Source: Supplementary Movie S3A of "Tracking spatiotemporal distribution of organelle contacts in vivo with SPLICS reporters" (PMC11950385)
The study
The authors use SPLICS, split-GFP reporters that become fluorescent where two organelle membranes lie close together, to film four kinds of organelle contact in zebrafish neurons, Drosophila wing neurons and a mouse motor neuron-like cell line.

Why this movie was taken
It belongs to the mouse cell series (S3A–D, one movie per reporter). By the order of the panels, S3A should be the short-range ER–mitochondria reporter; the caption itself does not say so. NSC-34 cells were transfected with the reporter, then differentiated for 48 h to grow long processes, which the paper calls axons. No other treatment is described. Green is reconstituted GFP; contact sites are expected to appear as small green dots. Single panel, live confocal imaging with a 63x objective. The methods give a frame interval of less than 6 s for 2 min; this file has 21 frames. No clock or scale bar is visible in the frames supplied.

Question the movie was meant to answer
Do ER–mitochondria contact sites in the axon change position over time, and if so how, and how fast?

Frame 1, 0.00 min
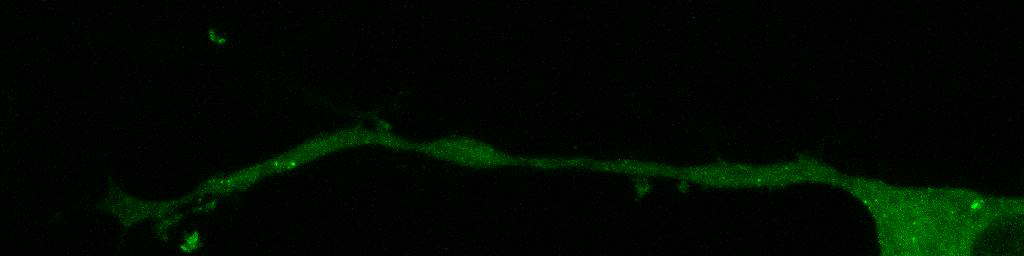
A differentiated NSC-34 cell has extended one long process from its soma, with swellings along the shaft, a few fine side projections and a splayed, growth cone-like tip. In such processes, ER tubules run alongside mitochondria, and tethering proteins hold the two membranes nanometres apart so that they can exchange calcium and lipids. If this is the short-range ER–mitochondria reporter, one GFP fragment sits on the outer mitochondrial membrane and its partner on the ER; they fluoresce when the gap is about 10 nm or less. Mitochondria are known to travel on microtubules via kinesin and dynein, so the film asks whether contacts travel too, or stay anchored.

At the start, the axon holds only a few distinct contact-like puncta, notably a small group in its distal third, with fainter ones nearer the tip. The soma carries scattered dots and one brighter cluster, perhaps several contacts crowded together or a reporter aggregate. Diffuse signal fills soma and process, probably background fluorescence or unresolved reporter, so only discrete dots that persist between frames can be trusted as contacts. One frame cannot show motion. Because split GFP reassembles almost irreversibly, later movement will be more informative than persistence about how contacts behave.

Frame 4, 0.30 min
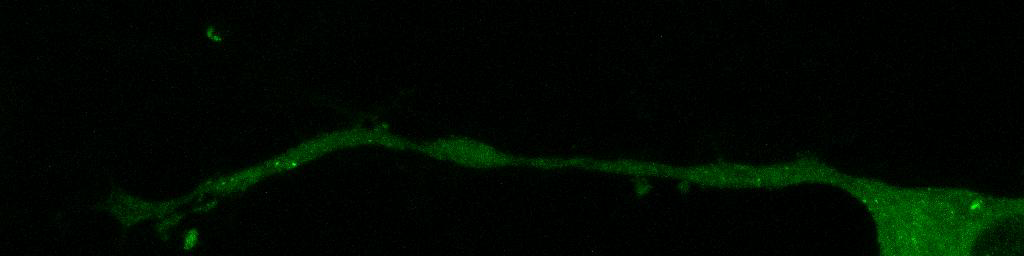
The axon's clearest contacts hold their positions over these 18 seconds: the two strongest puncta in the distal third keep the same spacing and place along the shaft. The dots where the axon leaves the soma and the bright somatic cluster also stay put. Fast mitochondrial transport elsewhere runs at roughly 0.5–1 µm/s, so a contact carried steadily at that rate should have moved about 10 µm, probably visible even without a scale bar. These contacts therefore probably sit on paused or anchored mitochondria, as most axonal mitochondria do in other neurons, often through syntaphilin or actin, although neither is labelled here.

The fainter distal dot and the somatic dots vary in brightness from frame to frame, which noise or slight focus changes could explain, so I would not read this as contacts forming or separating. The bright fragment beside the tip changes outline but lies outside the shaft, so it says nothing about axonal transport.

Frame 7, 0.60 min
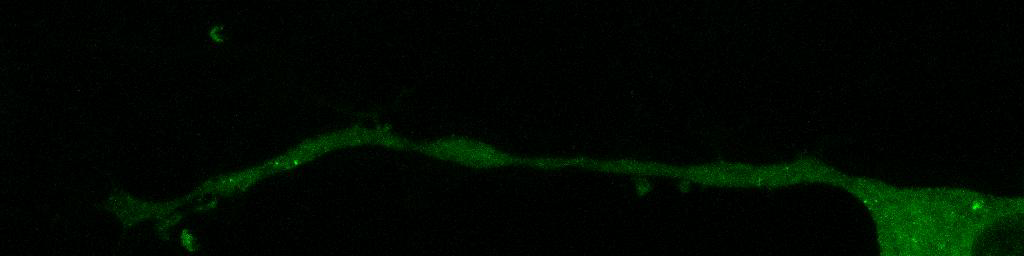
One dim contact-like punctum at the axon's bend starts a directed run toward the tip, covering about two dot widths in these 18 seconds, while the brighter contacts stay local. It hugs the inner side of the bend, and the shaft around it does not shift, so the punctum itself is moving. A mitochondrion hauled slowly along microtubules with its ER contact is one explanation; a contact sliding along the membranes or a vesicle is another.

In the strong distal pair, the contact nearer the soma creeps a fraction of a dot width soma-ward and the pair loosens slightly. The bend and proximal axon stay still, so this is probably local slack rather than drift or a run. The fainter pair nearer the tip holds, though one member is hard to see by the end.

The bright somatic cluster fluctuates between elongated and compact in place. Beside the shaft near the tip, a fine strand changes shape and brightens at one end, probably through actin remodelling. Bleaching dims the cell gradually, so weak dots could be lost without any contact separating.

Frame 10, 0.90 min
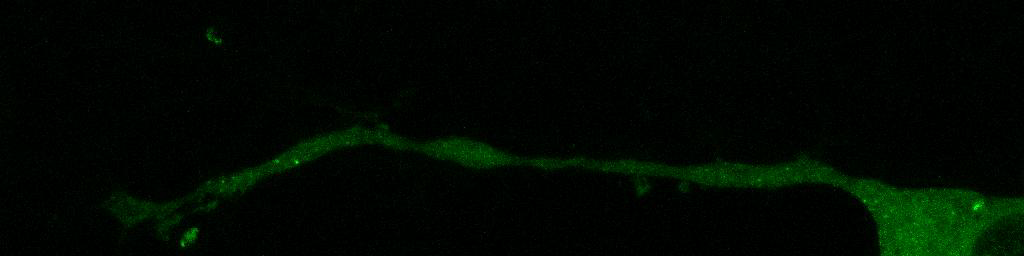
The dim punctum at the bend keeps travelling toward the tip, another two dot widths in 18 seconds, so its run has now lasted about 36 seconds in one direction. A persistent, one-way path fits motor-driven transport better than jiggling, though the organelle beneath it is unlabelled.

The brighter contacts make no such run. The strong distal pair opens briefly near 0.70 min, then partly closes again, with its members staying within about a dot width of their starting places; this looks like local movement of tethered membranes. The fainter pair nearer the tip also spreads, from roughly one and a half to more than two dot widths apart. Its member lost from view at 0.60 min is visible again, which supports a focus or noise dip rather than a separated contact. Neighbouring contacts in one shaft are therefore held independently, some mobile and most confined.

The somatic cluster elongates again in place. At the bend, fine membrane projections still frame a small gap that was there from the start, and the shaft edge near the tip becomes more ragged, probably as actin turns over.

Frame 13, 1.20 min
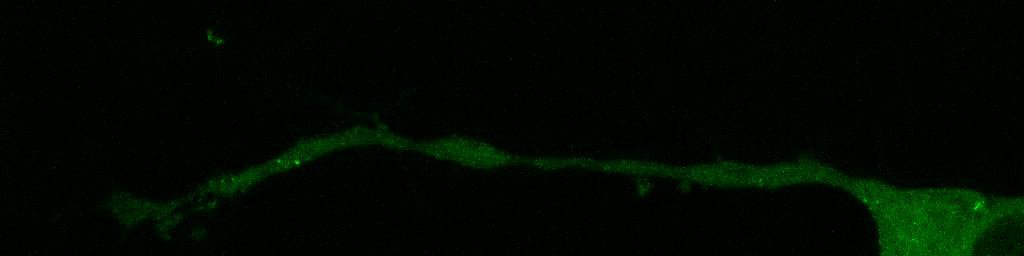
The travelling punctum finishes its tip-ward run and pauses: it advances slightly in the first 6 seconds, then stays in one place for the next 12. From 0.30 to 1.00 min it covered about five dot widths. A run followed by a stop is typical of mitochondria in other neurons, which switch between motors and anchors, although this punctum's organelle is not identified.

The brighter contacts remain confined. In the strong distal pair, the contact nearer the tip shifts soma-ward by under half a dot width and the bright one follows by less, so the pair closes a little and nearly regains its first spacing. That fits a tethered membrane jiggling. The fainter pair stays spread and varies in brightness.

The bright fragment beside the tip shrinks within about 6 seconds and is almost gone by 12. The axon does not fade with it, and the other outlying fragment dims only partly, so bleaching is unlikely; it probably tilted or drifted out of the optical section. The gap between projections at the bend persists, and the tip does not advance.

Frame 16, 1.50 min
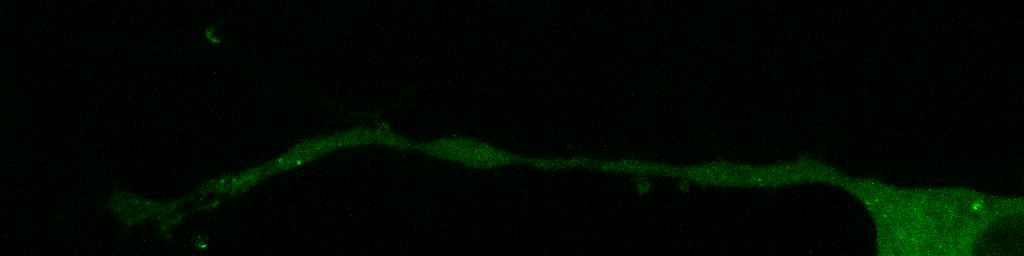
The punctum that ran from the bend stays paused, dimming at 1.40 min and then reappearing less than one dot width closer to the tip. A pause this long after a steady run suggests that its carrier has docked or lost motor drive, rather than that motion was random throughout.

The strong distal pair keeps its spacing while both contacts edge slightly soma-ward together, so they probably sit on one stretch of shaft or on linked membranes. By now the brighter one has crept about a dot width in 90 seconds, far slower than a motor run. The member nearer the tip is dimmer, more like a focus or bleaching effect than contact loss.

Where the axon leaves the soma, the dot against the cell margin moves slightly toward its partner, the first sign of movement there. The somatic cluster elongates again and ends compact.

The fragment beside the tip, a faint drifting blur at 1.20 min, brightens within one frame interval as a small spot displaced soma-ward. Such a return supports loose material moving through the optical section rather than new contacts assembling.

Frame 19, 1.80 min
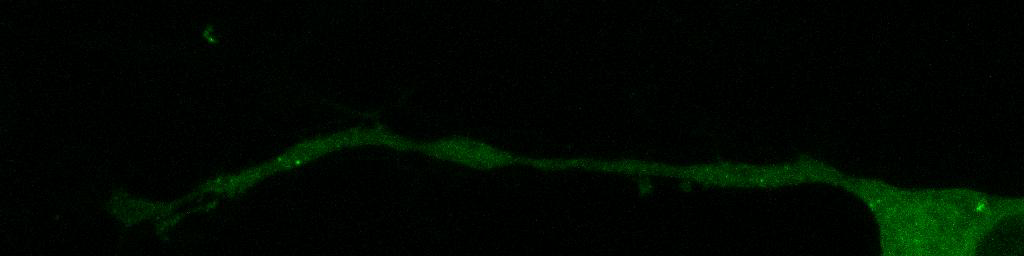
The soma and the first half of the axon now shift slightly away from the tip and carry their contacts with them. The bright somatic cluster moves most, by about half a dot width; the axon's base and the dots in the swollen proximal shaft follow by less, while the bend hardly moves. Neighbouring contacts sharing one graded shift suggests the cell body is being pulled or is settling, rather than motors moving each contact. The dot at the cell margin moves farther than the soma around it, closing on its partner, so it also has some local movement.

The distal contacts do not follow. The strong pair holds its spacing, and its member nearer the tip, dim at 1.50 min, is partly brighter again, without displacement. The punctum that had run from the bend remains parked near its stopping place. Docked or paused mitochondria remain the likeliest support, though they are unlabelled.

The fragment beside the tip vanishes again within 6 seconds, which fits loose material. At the bend, a bright membrane knob flattens as a fine projection becomes clearer, through remodelling or tilt.

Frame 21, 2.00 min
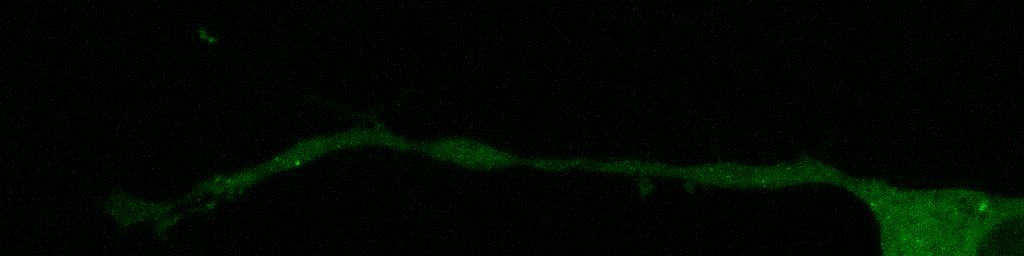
The soma keeps shifting away from the tip, and the cluster, the axon-base dot and the dot in the swollen proximal shaft all go with it. The fainter contacts near the tip edge the other way, so the two ends separate very slightly. This could be gentle stretching of the axon, although a small change in image scale would look similar. Either way, motors need not have moved these contacts.

The brightest distal punctum ends within about a dot width of where it started. Its partner fades to roughly half its first strength, far more than the bright dot beside it, and lies slightly nearer the tip. Bleaching alone should dim both, so focus tilt is likelier than separation, but loss cannot be excluded. The punctum that ran from the bend stays parked.

At the bend, the fine projection dims, then looks longer, through actin-driven growth or tilt into focus.

The axon's contacts therefore behave in two ways: most are confined, probably on docked mitochondria, and one dim punctum made a directed run and stopped. Split GFP's poor reversibility may itself stabilise contacts, and one cell cannot give frequencies.

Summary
If this is the short-range reporter, each dot marks ER and outer mitochondrial membrane held within about 10 nm, close enough for calcium and lipid exchange. The differentiated NSC-34 cell keeps few clear contacts in its axon, mainly a strong pair in the distal third, fainter ones toward the tip and others near the soma. Most are confined: the brightest creeps soma-ward by about a dot width between 0.00 and 1.50 min and then holds, while its partner jiggles and fades to about half. One dim punctum behaves differently. From 0.30 to 1.00 min it runs from the axon's bend toward the tip, about five dot widths in 42 seconds, then pauses to the end. The somatic cluster repeatedly changes shape in place. After about 1.50 min the soma and proximal axon shift slightly away from the tip, carrying their contacts. Fine projections remodel, but the axon does not grow.

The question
Axonal contacts mostly keep their positions, but a directed run does occur. The frames at 0.30, 0.60 and 0.90 min show the dim punctum advancing tip-ward along the inner side of the bend; those at 1.20 and 2.00 min show it parked. Without a scale bar speed is only a guess: if a dot is 0.3–0.5 µm wide, the run averaged roughly 0.04–0.06 µm/s, and the bright contact's creep was about ten times slower. Mitochondrial top speeds in cultured mouse or rat-type neuronal networks reach about 0.7 µm/s [PMC6128875], so this would be slow transport, perhaps of a mitochondrion with its ER contact. Docked or paused mitochondria probably explain the confined dots, though mitochondria are unlabelled. The movie answers partly: it cannot identify the moving punctum's organelle, follow movement between frames, or speak for other cells or for native contacts, which poorly reversible split GFP [PMC5988678] may stabilise.

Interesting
A single dim punctum runs and then stops (0.30, 0.60, 1.00 and 2.00 min) while brighter neighbours stay confined. Contacts may travel with a moving mitochondrion and persist through its arrest. Confidence is high that it moves one way, low that it is an ER–mitochondria contact; two-colour imaging with mitochondrial and ER markers, at sub-second intervals, would test this.

The soma and proximal contacts shift away from the tip late (1.50 to 2.00 min), while the fainter contacts near the tip edge the other way. The axon may be stretching slightly under tension, but a small change in image scale would look alike. Confidence is low; fiducial beads, a membrane marker and blebbistatin would separate these.

The somatic cluster alternates between compact and elongated without dispersing. It could be several contacts on one rotating mitochondrion, crowded organelles, or a reporter aggregate. Confidence is high that its outline changes, low about its identity. Mitochondrial and ER markers with super-resolution imaging, or correlative electron microscopy, could distinguish these.

